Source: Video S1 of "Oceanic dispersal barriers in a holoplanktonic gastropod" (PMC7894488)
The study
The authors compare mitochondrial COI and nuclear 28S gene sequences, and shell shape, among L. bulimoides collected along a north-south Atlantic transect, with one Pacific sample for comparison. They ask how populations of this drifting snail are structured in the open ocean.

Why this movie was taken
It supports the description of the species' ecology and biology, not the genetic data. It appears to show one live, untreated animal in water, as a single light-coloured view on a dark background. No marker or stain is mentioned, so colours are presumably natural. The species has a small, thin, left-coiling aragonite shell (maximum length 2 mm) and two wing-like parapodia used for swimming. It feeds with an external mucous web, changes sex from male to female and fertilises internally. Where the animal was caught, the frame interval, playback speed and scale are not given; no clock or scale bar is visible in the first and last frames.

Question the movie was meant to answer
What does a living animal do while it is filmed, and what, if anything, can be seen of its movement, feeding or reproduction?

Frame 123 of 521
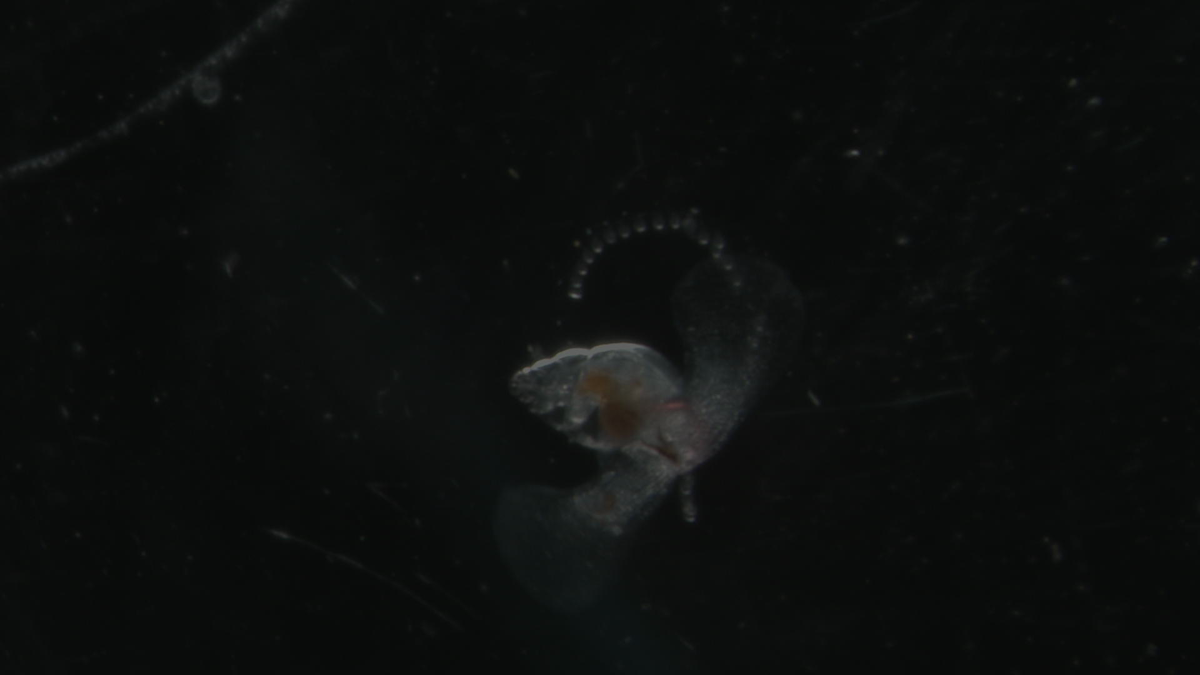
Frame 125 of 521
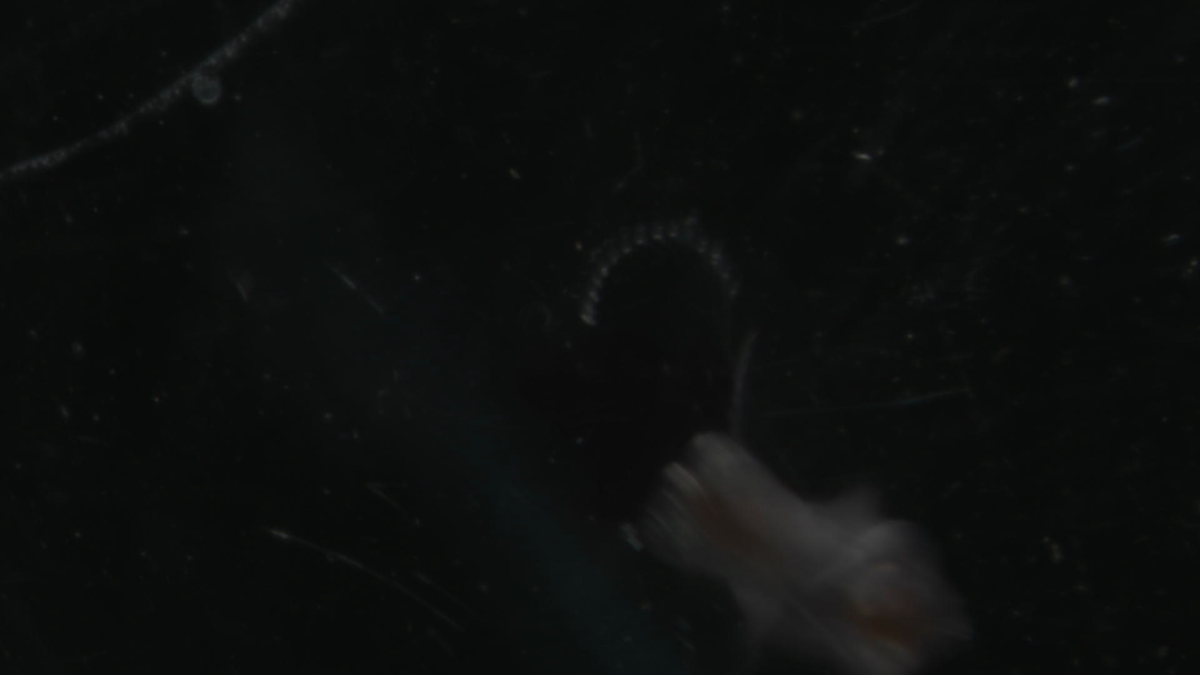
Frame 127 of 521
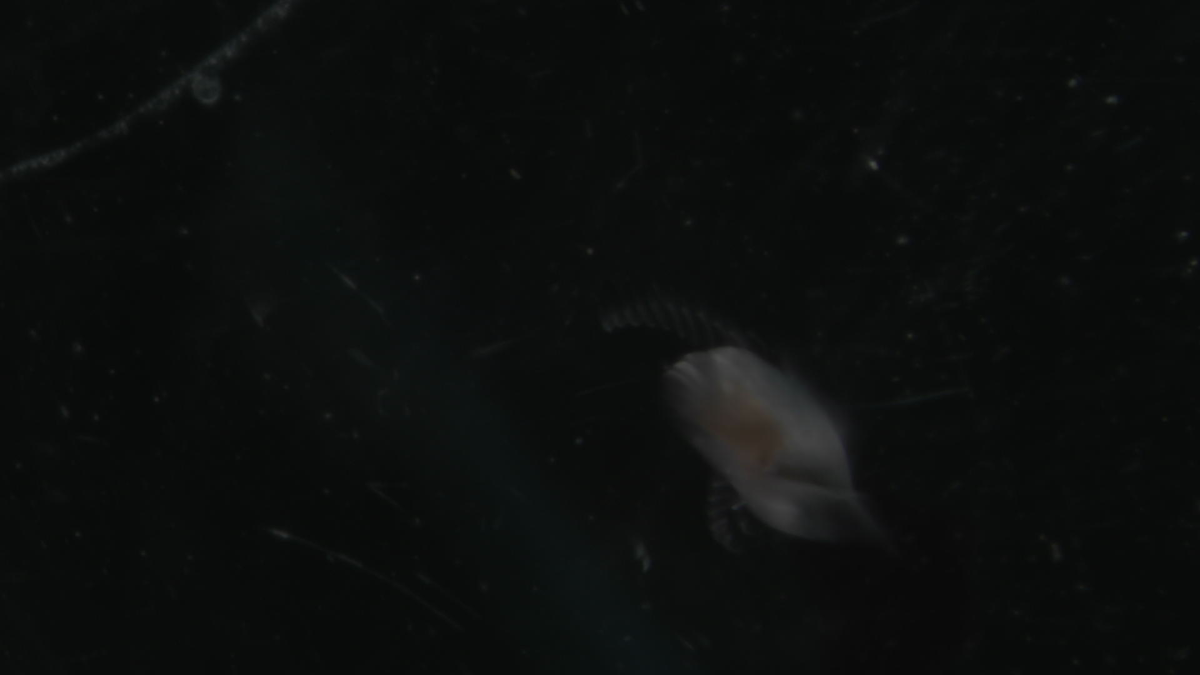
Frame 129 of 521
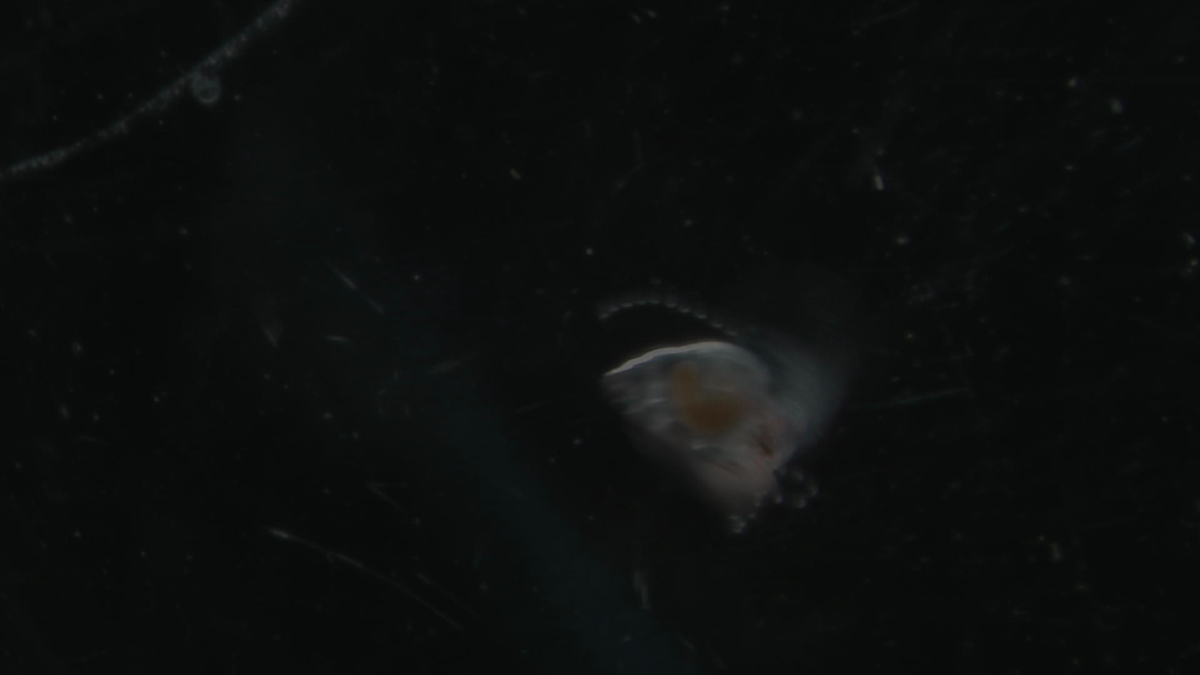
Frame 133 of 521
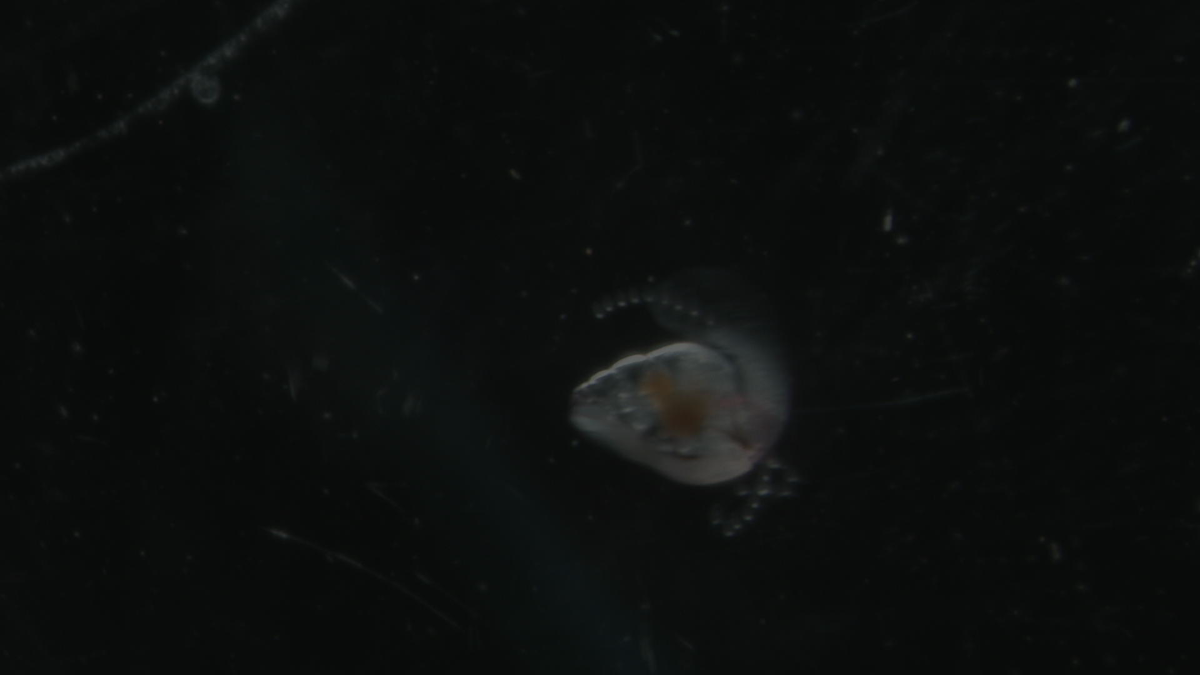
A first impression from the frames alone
The burst returns the snail close to its starting place and orientation. The first stroke sequence left the shell about a quarter-turn from its start. The much larger burst ends with the shell pointing almost as before, with only a small net displacement. An out-and-back path followed by the same resting pose could come from a two-phase wing stroke, the shell pitching like a pendulum, an elastic mucous tether, or confinement by the dish. Recovery of orientation as well as position makes random darting less attractive.

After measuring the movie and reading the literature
Sea butterfly darts out and comes back
In one of two bursts filmed, an egg-laying sea butterfly at rest darts about two shell lengths away, comes most of the way back within a few frames and settles about a third of a shell length from its start, pointing almost the same way.

What caused the return cannot be decided from this movie: it holds one animal and two bursts, and only one of the two ends near where it began. The tests that would decide (cutting the egg string, comparing animals without strings, side-view high-speed filming) cannot be run here.

The return itself is seen. The snail rests until frame 123, its gut moving about half a pixel per frame while nearby particles drift several. In frames 124-126 it shoots to the lower right by at least 369 px, about two shell lengths. By frame 127 most of that is undone, and after a slower slide it stops at frame 137, 54 px from its start. Its heading then differs by about 6-12 degrees. Dish marks and tracked particles do not make the same jump. In the other burst the shell turned about 70-100 degrees and did not regain its first resolved position, although that burst may have begun before filming.

Recovered heading is weaker evidence than the first reader thought. The apex is at the upper left both going out and coming back, so no turn-round is seen. The wings form a point ahead on leaving and behind on returning, which suits opposed strokes of one wing-beat bout. Both bursts end in a leftward slide as the wings reopen. I favour this ordinary explanation at about 50%; powered return is inferred, because each frame blurs several positions together.

A tether is the main rival, at about 25%. The free end of the egg chain moves only 26-47 px during the burst and a strand joins it to the animal. The early return points between the two ends of the chain rather than at the starting place, and the path is a loop. That counts against a simple retrace and somewhat for a pull. Against recoil, the egg-bearing part is no longer in frame 125 than before, and the chain stays arched, its free end nearly still, while the shell makes its final slide. No anchor is visible. A loose chain dragging in water would look similar. A wall beyond the picture edge also remains possible.

The paper uses the video only for egg-string laying; its Figure S1 picture could not be displayed. The nearest paper opened reports a sea angel whose body pitches forwards and backwards with each half-stroke. What is left as new is one descriptive case, without a tested mechanism.

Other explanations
Elastic mucus or egg-string tether, about 25%. FOR: the free end shifts only 26-47 px while the animal goes 369 px; a faint strand joins chain and animal in 125 and the chain straightens in 126; the early return heading lies between the chain's ends; the late slide decelerates. AGAINST: no fixed anchor is seen; the egg part did not lengthen, though the clear strand beside it could have; the chain is arched during the slide; the other burst, with a chain present, did not return. A loose chain acting as a drag anchor would also lag.
Wall, surface film or drop edge, about 10%. FOR: the animal dwells at the turning point in frames 125 and 126. AGAINST: no boundary is visible; the turning point is at the picture edge, so this is untestable.
Chance landing after undirected beating, about 10%. FOR: 1 of 2 bursts did not return. AGAINST: position and heading are both close; no statistics are possible.
Pendulum pitching alone, about 3%. AGAINST: the whole shell translates about two shell lengths.
Camera, dish or water motion, or a splice, about 2%. AGAINST: dish marks and tracked particles did not jump.

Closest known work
PMC13579600 (opened, passages) is the nearest: a sea angel with two half-strokes, each with a power phase, wings wrapping the body and the body pitching forwards and backwards with each half-stroke. Differs: a shell-less species swimming freely or hovering; in the passages read there is no darting out and back to a resting place and no egg string. Left as new: one descriptive case of a laying L. bulimoides returning near its place and heading. No mechanism is new.
PMC7894488 (opened, source): same movie, egg laying only.
PMC9815461 (not opened, abstract only): Clione swim acceleration; different animal and question.
PMC9060506 (not opened, abstract only): particles recoil on elastic mucus strands in pig airways; a physical analogy for the tether.
Murphy et al. 2016 on Limacina, cited by both opened papers, was not found in the searches and not read; it may describe the stroke.

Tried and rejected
Camera or dish jump: rejected by registration of fixed marks. Water slosh: no matching jump in the few tracked particles. Duplicates or splice: none by frame differencing; frame blending cannot be excluded as the source of double images. Bright-area centroid and ellipse angle: contaminated by wings, replaced by gut tracking and template rotation. The first template run gave no output, replaced by a check. Egg-chain stretch: no lengthening found in frame 125; egg picking was automatic with stray peaks, and frames 126-127 were too blurred to use. Retrace of the outward path: not supported, the path is a loop. Wing-beat rate and speed: no clock, not attempted.

